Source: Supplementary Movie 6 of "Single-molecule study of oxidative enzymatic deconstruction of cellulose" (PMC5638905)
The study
The authors use real-time atomic force microscopy (AFM) in liquid to watch single enzyme molecules on cellulose nanocrystals made from filter paper and fixed on graphite. The enzymes are a hydrolytic cellulase, CBH I from Trichoderma reesei, and oxidative enzymes, LPMOs, from Neurospora crassa. There are no living cells.

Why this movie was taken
It shows a nanocrystal with CBH I and LPMO both present, to be compared with CBH I alone (Movie 2). In the described protocol, crystals were incubated with the C1-oxidizing LPMO (NcLPMO9F) for 45 min at 25 °C in buffer with ascorbic acid before CBH I was added. There is no fluorescent label: grey level is AFM height, brighter being higher. The long rod is the nanocrystal and the dark background is the graphite support. One panel; the printed clock runs from 0 to 1 min 50 s over 23 frames, about 5 s apart. Scale bar 20 nm. What the dashed turquoise circle marks in this movie is not stated.

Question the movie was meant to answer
Where are enzyme molecules found on the crystal when both enzymes are present, and what do they do over time?

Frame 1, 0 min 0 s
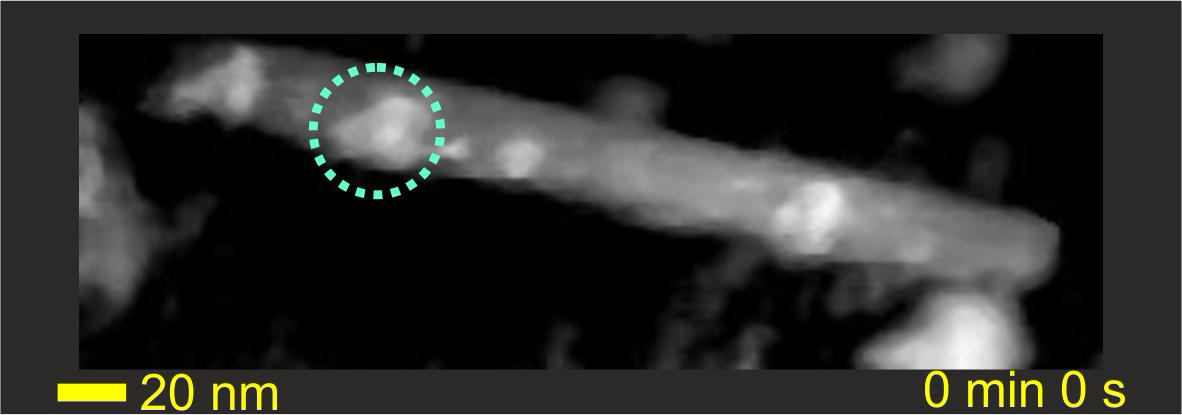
The substrate is a cellulose nanocrystal, a bundle of parallel glucan chains packed so tightly that few chains are accessible to enzymes. CBH I normally binds the surface with its carbohydrate-binding module, threads a chain end into the tunnel of its catalytic domain and moves along it processively, releasing cellobiose; the T. reesei enzyme starts from reducing ends. The LPMO instead uses a copper site on a flat face, with ascorbate as electron donor, to cut chains oxidatively within the crystalline surface. Such cuts could loosen chains and open sites away from the tips. The benefit is not assured, because C1 oxidation alters the very end CBH I threads, and a C1-oxidizing LPMO impeded the T. reesei enzyme in bulk assays (PMC8047454). The test is whether CBH I now occupies the crystal body, and whether it moves, stays or leaves.

At the start the crystal is intact along roughly 270 nm, and it already carries raised bodies: one near one tip, one inside the circle, a smaller one beside it, and a tall one toward the other end. Several therefore sit on the crystal's exposed upper face along its length, not only at the ends, as expected if internal sites are available. They are probably bound enzyme, but height cannot tell CBH I from LPMO. The circled body, over 20 nm across, could be several molecules or one broadened by the tip. Motion and catalysis cannot be judged from one frame.

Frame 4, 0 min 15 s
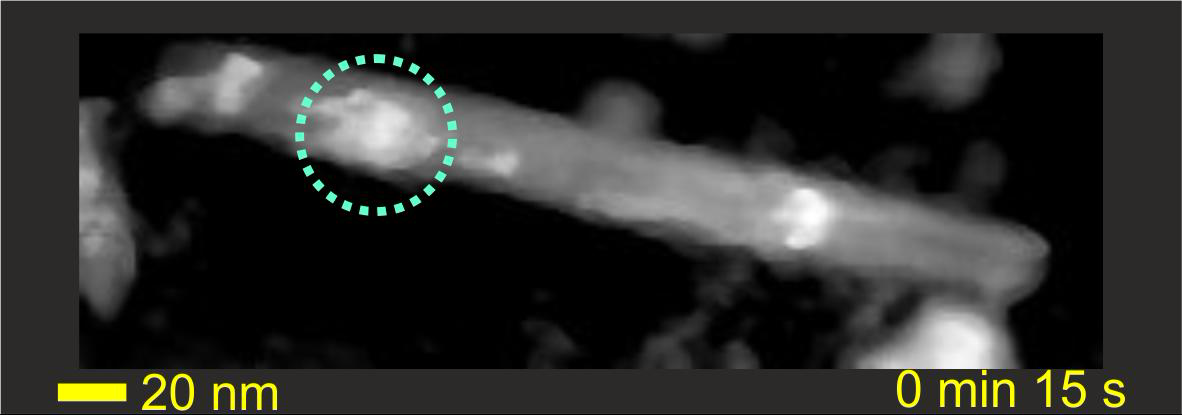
The bound enzymes mostly hold their places while their local occupancy fluctuates. The tall body toward the far end, the one near the opposite tip and the small neighbour of the circled group all keep their sites to within 1–2 nm, the measurement limit. The neighbour swells at 10 s and shrinks to a small spot by 15 s, so molecules probably join and leave one site. A faint spot beside the tall body, on its far-tip side, is likewise present only at 5 and 10 s.

In high-speed AFM, T. reesei CBH I slides at 3–7 nm/s, and single-molecule tracking found about 90% of molecules static (PMC8390518). At such speeds 15 s would cover tens of nanometres, so none of these bodies shows a sustained processive run. If they are CBH I, they are probably attached without threading a chain, stalled or blocked by neighbours.

The circled body loses part of its raised area at 10 s, then covers more of the crystal's width and reaches further toward the nearer tip. This suggests several loosely held molecules, perhaps with new arrivals; loosened chains or tip-induced movement could also contribute. The crystal shows no clear shortening or thinning, so catalysis remains unproven.

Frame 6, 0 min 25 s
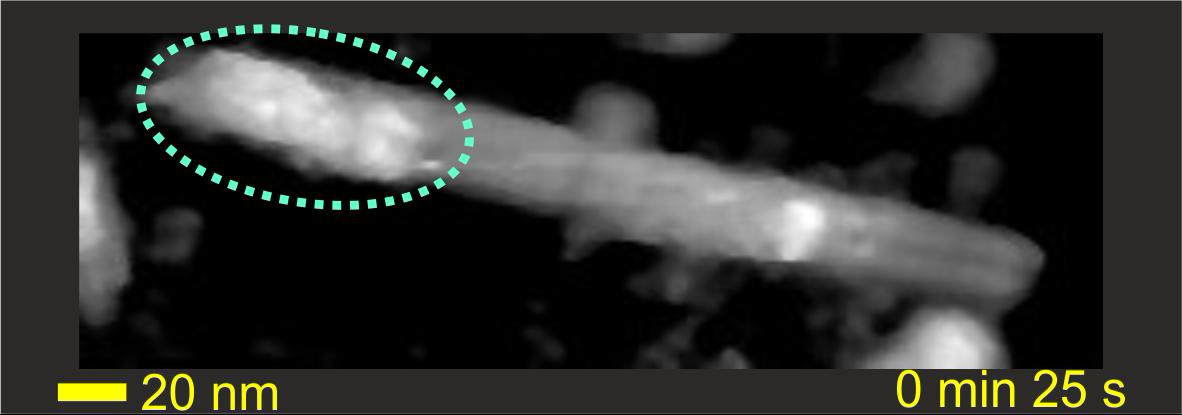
Enzyme is probably accumulating on one end of the crystal, changing scattered attachment into a crowded layer. By 20 s the body near the tip has grown to a patch about 45 nm long, separate from the originally circled group; by 25 s the gap fills and the two join into raised material roughly 70 nm long. Growth across two scans strengthens the case for recruitment over simple rearrangement. The area is too large for a few CBH I molecules, whose catalytic domain is about 5 nm, so new molecules probably bound from solution. Swollen or loosened chains could add height.

The small neighbour is gone from its site by 20 s. It either detached or slid some 20 nm into the cluster, which these scans cannot separate. The tall body toward the other end stays put, and most of the crystal there stays bare, so binding is local, perhaps where LPMO disrupted the surface. The crystal has not clearly shortened.

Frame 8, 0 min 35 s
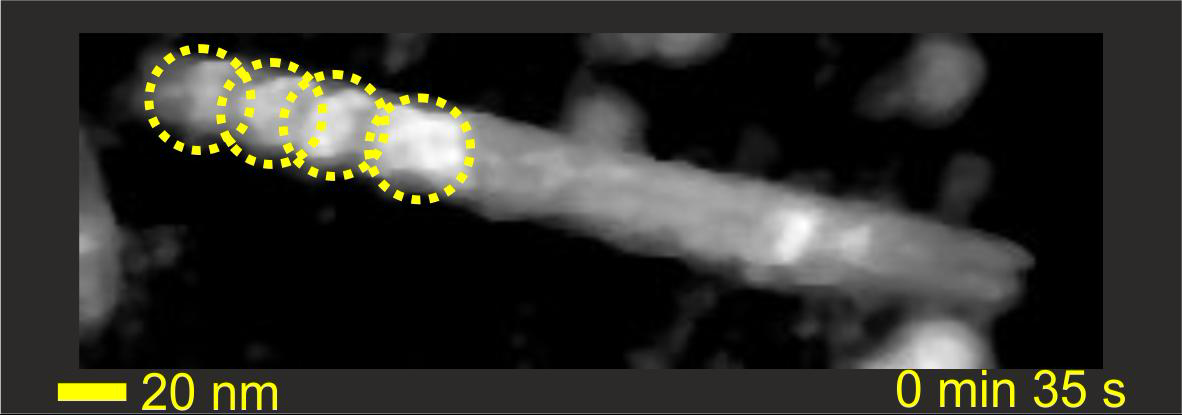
The crowded enzyme layer is breaking up into separate groups while its leading edge moves along the crystal, away from the near tip. The layer is still continuous at 30 s. By 35 s it has become four raised bodies about 20–25 nm apart, with lower crystal surface between them. That weakens the idea of uniformly swollen cellulose and favours bound enzyme.

The inner edge hardly moves until 30 s, then advances about 15 nm by 35 s, while stable bodies elsewhere stay put. At roughly 3 nm/s, this matches speeds reported for processive CBH I, so molecules may have slid inward after a jam loosened. One step cannot exclude binding at the front and detachment behind it, which would also explain the lower surface near the tip.

Toward the other end, the tall body keeps its site and a second body returns beside it, 16–17 nm away, where a faint spot sat at 5–10 s. One site there is probably being refilled.

The far tip, rounded until 25 s, shows a notch between two prongs at 30 and 35 s. The bundled crystallites may be parting at their ends, though a change in the probe or its contact could also sharpen the outline. The crystal shows no clear shortening, so cutting is still not demonstrated.

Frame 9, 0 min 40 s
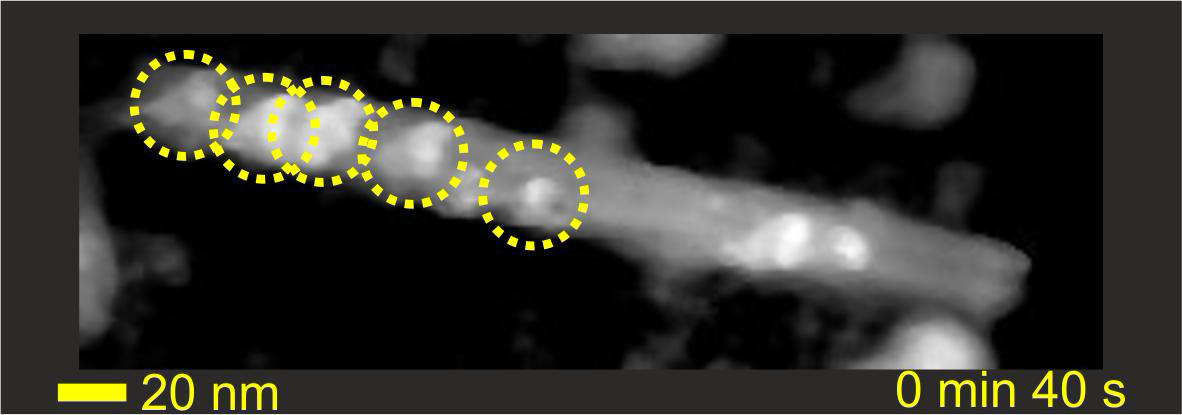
The enzyme layer is thinning at its leading edge, and a separate molecule or small group now sits further in on the crystal body. The front group, broad at 35 s, shrinks to a smaller, lower peak. A compact body about 8–10 nm across, close to the size of a single enzyme after tip broadening, appears some 35 nm further along, on surface that was bare. A low raised patch lies between them.

One reading is that CBH I left the jam and slid ahead: about 25 nm from the old front edge in 5 s, roughly 5 nm/s, is plausible for this enzyme. Detachment at the front with fresh binding at an internal site, perhaps opened by LPMO, fits equally well. The group itself has not kept advancing, which weakens my earlier suggestion that the layer was moving inward together.

Toward the other end, the two bodies keep their 17 nm spacing, so they remain bound without detectable travel. The crystal shows no clear shortening.

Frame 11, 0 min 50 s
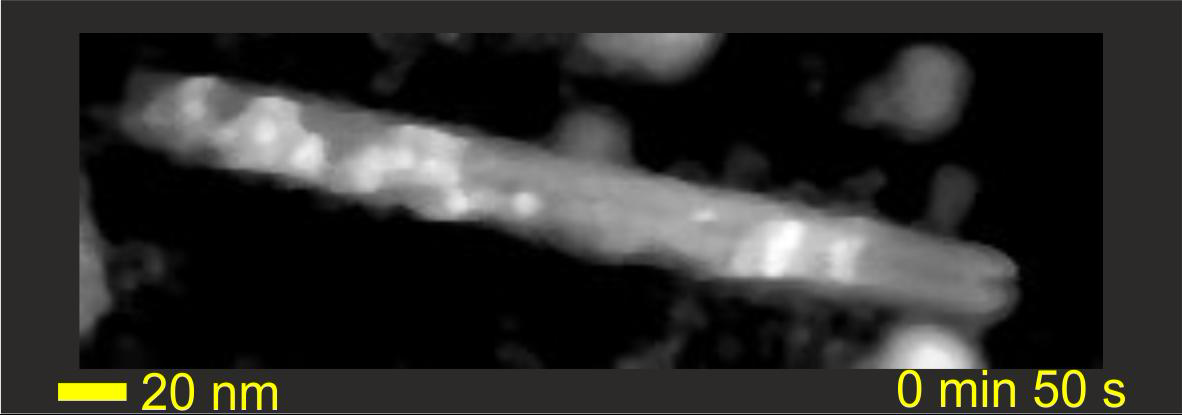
The bound enzymes are regrouping behind a molecule that stays put. The compact body on the inner crystal keeps its distance of about 77 nm from the tall body toward the far end for the full 10 s. A CBH I running at the 5 nm/s I proposed would have covered some 50 nm, so that reading is weakened: the molecule either stalled after a short slide or bound there directly. If it is CBH I, it may lack a threaded chain or be held by an obstacle.

The compact body is no longer isolated. At 45 s a curved raised strip about 20 nm long links it to the front of the crowded layer along one flank, and by 50 s the strip has resolved into small beads. Molecules probably fill the track behind it, as in a short queue, but separate arrivals would look the same.

Further back, a new body fills the gap in the layer by 45 s, and by 50 s this part is a raised area about 35 nm long. My earlier report of a thinning front therefore described a temporary loss. Nearer the tip, a pair of bodies holds its spacing, with bare cellulose between it and the broad group. The far-end enzymes keep their sites, and the crystal shows no clear shortening.

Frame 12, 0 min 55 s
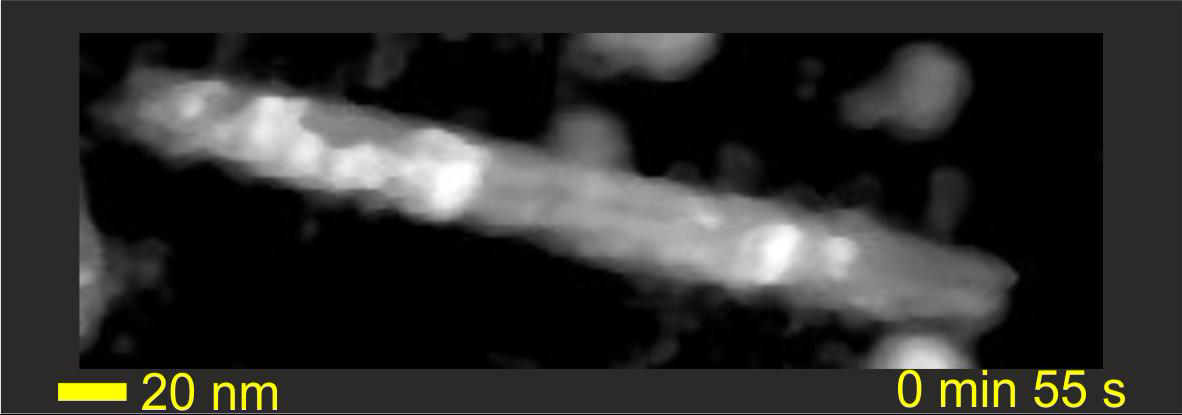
The enzymes on the crystal body are exchanging rather than travelling. The compact molecule that had held its inner site from 40 to 50 s is gone, leaving bare cellulose, and the beads that linked it to the crowded layer have gone from the same stretch. They probably detached, which fits weak attachment better than a processive run. A move of about 20 nm back into the layer is also possible, since that layer's front is now a taller, more compact body. If the molecule was CBH I, sliding back would reverse the direction of the run I first proposed, and this enzyme moves one way along a chain.

The layer has closed up again, with a row of bodies bridging the bare gap seen at 50 s over roughly 70 nm. The crystal gains raised material overall, so new molecules probably bound as others left. The inner edge of the broad group shifts only about 5 nm, so this is rebinding or local shuffling, not advance.

Toward the other end, the tall body stays, while its neighbour shrinks from a band across the crystal to a spot about 10 nm wide, probably losing or shifting a molecule. The crystal shows no clear shortening.

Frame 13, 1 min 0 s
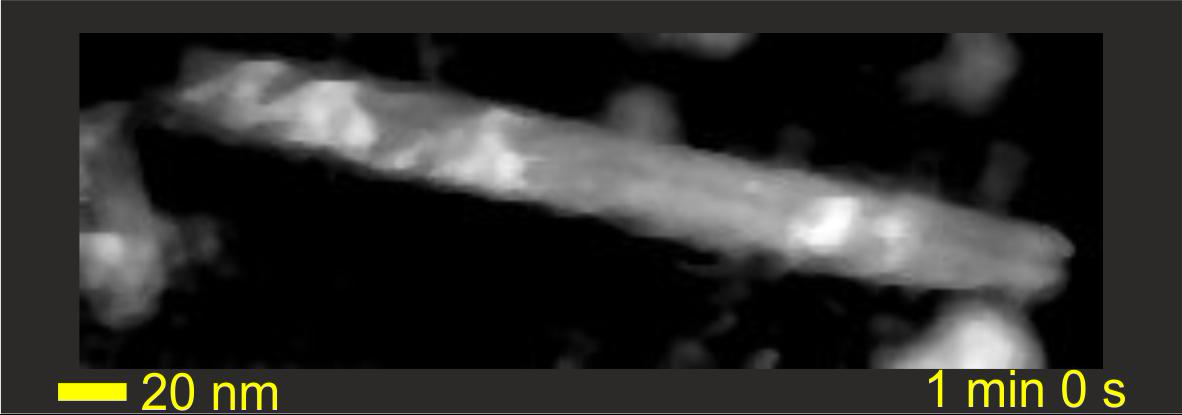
The crowded enzyme layer is opening up again by losing molecules from its middle. The row that spanned about 70 nm at 55 s is now two main groups roughly 50 nm apart, with low cellulose and only a faint raised trace between them. The middle bodies either detached or joined the broader group on the tip side. The inner group keeps its distance of about 95 nm from the tall body toward the far end, so the front has not advanced. This second opening and closing of the gap fits weak, reversible binding in one favoured region, perhaps where LPMO loosened the surface, better than a moving queue of CBH I.

The tall body remains bound. Its neighbour spreads across the crystal again at the same spacing, so my suggestion that it had lost a molecule is weakened; reorientation or brief exchange at one site is likelier.

The crystal remains about 270 nm long, giving no visible sign of net digestion.

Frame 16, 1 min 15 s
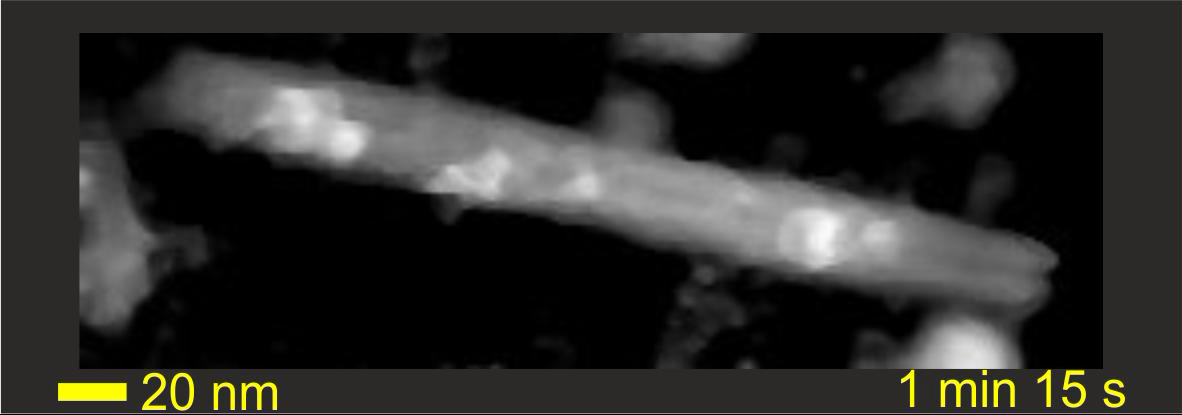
The enzymes are coming and going at a few favoured regions of the crystal rather than moving along it together. By 1 min 15 s a compact body has appeared on the inner crystal, on surface that looked bare one scan earlier. It lies about 72 nm from the tall body, 5–6 nm nearer than the molecule that left before 55 s. That spacing is free of image drift, so the two bodies share a region rather than demonstrably one site, and a lasting internal site opened by LPMO remains a guess. A molecule sliding 20–25 nm out of the nearby group in 5 s and stopping at an obstacle fits too.

That nearby group spans the crystal at 1 min 5 s, then shrinks to one side. The tip-side group loses its tipmost body, about 10 nm of its length, by 1 min 15 s. At 1 min 10 s a small third body extends it about 8 nm inward, but this is gone one scan later, so the inner edge makes no net advance. Detachment and brief attachment explain this better than marching inward.

The tall body and its neighbour stay 15–17 nm apart, and the crystal remains about 270 nm long.

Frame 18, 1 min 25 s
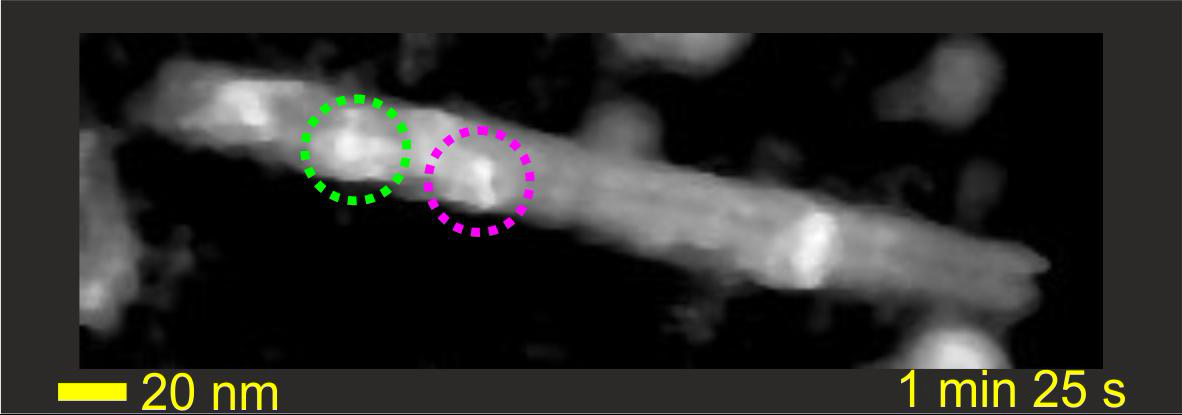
Enzyme gathers again on the near-tip half of the crystal, while a few molecules stay on as the markers pick out two bodies. At 1 min 20 s the tip-side pair becomes taller and spreads across the crystal. By 1 min 25 s a raised patch has grown between the two marked bodies, along one flank, where the cellulose was nearly bare at 1 min 15 s. New binding probably dominates, though some of this material could have slid out of the first marked body.

The compact body on the inner crystal is gone by 1 min 20 s, so that visit was short, which weakens my idea of an obstacle there. A faint spot about 40 nm further along, present only in that scan, could be the same molecule sliding at about 8 nm/s, or a brief arrival. A small body at one edge of the far tip is equally brief.

The tip-side pair separates from about 15 to 33 nm, mostly because the tipward body shifts toward the near tip while the marked one creeps about 5 nm inward. Parallel chains should send CBH I one way, so rebinding or crystallites of opposite polarity fit better. An LPMO is a further candidate, since a related one moved both ways along cellulose, though far more slowly at 0.25 nm/s (PMC5815216). The second marked body barely moves.

The tall body's neighbour is gone by 1 min 25 s as the tall body spreads across the crystal; it detached or joined it. Crystal length is unchanged.

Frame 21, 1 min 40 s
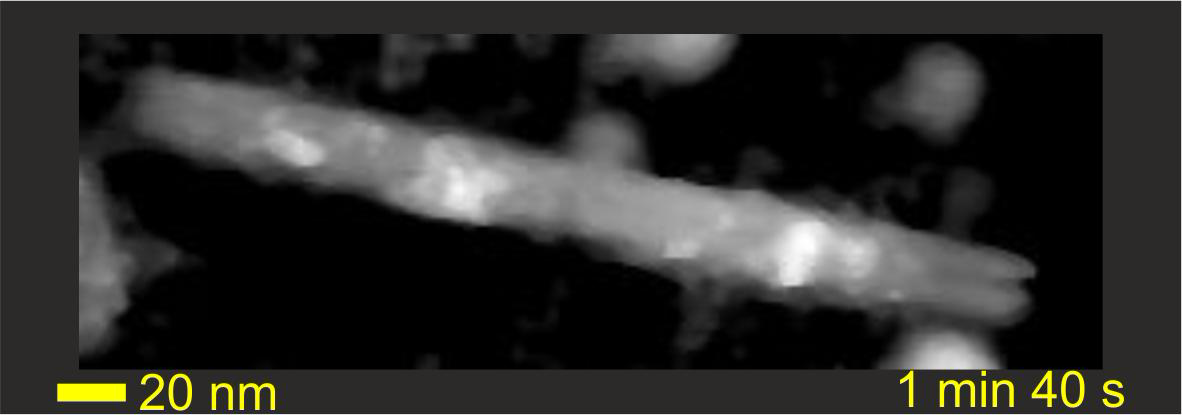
One enzyme body may make a short run inward and join another, but the joined group does not last. The two marked bodies still sit about 35 nm apart at 1 min 30 s. By 1 min 35 s the tipward one has left its place and a tall body adjoins its partner about 25 nm further in, while the partner holds about 100 nm from the tall body. A run at 5 nm/s fits processive CBH I, and the direction matches the inward shifts seen at 35–40 s, so my view of exchange without travel may be too strict. However, the raised patch on that flank was already there at 1 min 25 s and persists, dimmer, at 1 min 30 s. It lies where the tall body then appears, so detachment of the tipward body and growth of the patch explain the merger equally well.

By 1 min 40 s the group has lost much of its raised area and about 12 nm of its tipward side, while the partner stays. A stable jam would have held together; the newcomer probably began to detach.

The body nearest the tip is gone by 1 min 30 s, having detached or joined the then broader tipward body. By 1 min 40 s a new body sits about 50 nm behind the group, probably a fresh arrival. The tall body's neighbour returns at its usual 16–17 nm spacing, favouring repeated binding at one site. Crystal length is unchanged.

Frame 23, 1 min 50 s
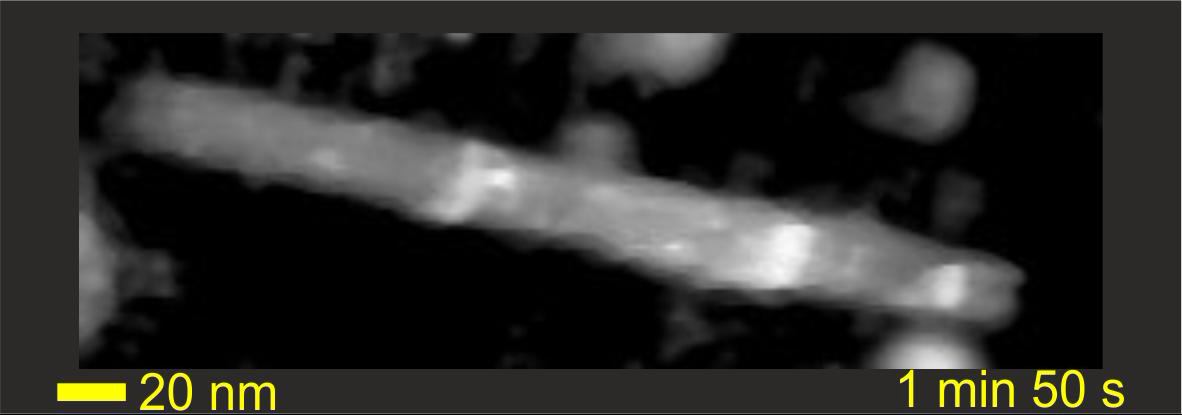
Enzymes are still turning over while a new body attaches near the far tip. By 1 min 45 s it occupies previously bare crystal, about 20 nm from that tip, and at 1 min 50 s it keeps its spacing of about 48 nm from the tall body. It most simply arrived from solution, perhaps at accessible chains near the tip. The tall body's neighbour fades in the same scan, so a slide of about 30 nm (6 nm/s) is possible, in the inward direction proposed earlier. The tall body also broadens, so the neighbour may instead have joined it.

The body behind the joined group is reduced to thin scan-line streaks by 1 min 45 s, then a faint spot, as expected if it is loosely held and leaving. The group itself keeps shrinking, and between 1 min 45 s and 1 min 50 s what remains shifts 10–12 nm inward relative to the tall body. At about 2 nm/s this could be a short processive step, perhaps by an enzyme freed from a block, but loss behind and binding in front would give the same shift in one scan.

Enzymes thus occupy the crystal body as well as its ends, with long stays, exchange and at most short runs. The crystal remains about 270 nm long, and these frames alone cannot show that LPMO created the sites.

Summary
CBH I uses its binding module and tunnel-shaped catalytic domain to hold and process cellulose chains, while LPMO cuts chains oxidatively at the crystal surface, which could open internal sites. Probable enzyme bodies already sit on the crystal's upper face and near one tip at 0 s. From 20 to 25 s they crowd into a layer about 70 nm long, which separates into four groups by 35 s. The layer thins at its front at 40 s, closes at 55 s and opens again at 1 min 0 s, consistent with binding, detachment and local shuffling. A compact body occupies an inner site from 40 to 50 s, briefly linked to the layer by a strip of material; another appears 5–6 nm away at 1 min 15 s and is gone by 1 min 20 s. Enzyme gathers on the near-tip half again at 1 min 20–25 s. At 1 min 35 s one body joins a stationary partner, but the joined group shrinks from 1 min 40 s. By 1 min 50 s most of the layer's region is bare, the tall body remains, and a body sits near the far tip. The crystal stays about 265–270 nm long.

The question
The movie answers partly. Enzyme-sized bodies and larger clusters occur on the upper face along the crystal body and near both ends. Most appear, merge or disappear within seconds to tens of seconds, while the tall body keeps its site throughout. Possible moves, at 35 s, 1 min 35 s and 1 min 50 s, cover only about 10–25 nm in one scan, so sliding cannot be separated from detachment and rebinding. Against CBH I alone (Movie 2), the contrast is clear: there the crystal is bare in many scans and carries at most two marked bodies at once, whereas here several are present throughout. This supports more CBH I binding after LPMO treatment, but it compares one crystal with another, and matching of enzyme dose and height scale is not established. In Movie 3, which follows LPMO, most marked particles lie along the crystal's sides, so the bodies on top are more likely CBH I, though height alone does not identify them. Digestion is not visible here.

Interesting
First, the tall body stays for 110 s while its neighbour repeatedly fades and returns 15–18 nm away, starting with a faint spot at 5–10 s. Static CBH I molecules elsewhere stayed about 89 s on average (PMC8390518), so this could be a stalled CBH I beside a reusable defect. I am confident of the persistence, but not of the identity. Labelled CBH I, or catalytically inactive and binding-module-free variants, would test it.

Second, the crowded layer forms, then largely clears by 1 min 50 s. Its sites may be used up, C1-oxidized ends may be poor starting points for CBH I (PMC8047454), or the scanning tip may remove weakly held enzyme. I am confident of the loss, unsure of the cause. Varying scan force and interval, then adding fresh enzyme, would separate these.

Third, the far tip is rounded until 25 s, and from 30 s a notch between two prongs shows in most scans. The crystal may be a bundle of crystallites, possibly of mixed polarity, that part at their ends. I am fairly confident of the outline change but not of its cause, because a change in the probe could sharpen it. Enzyme-free imaging and reducing-end labelling would test it.

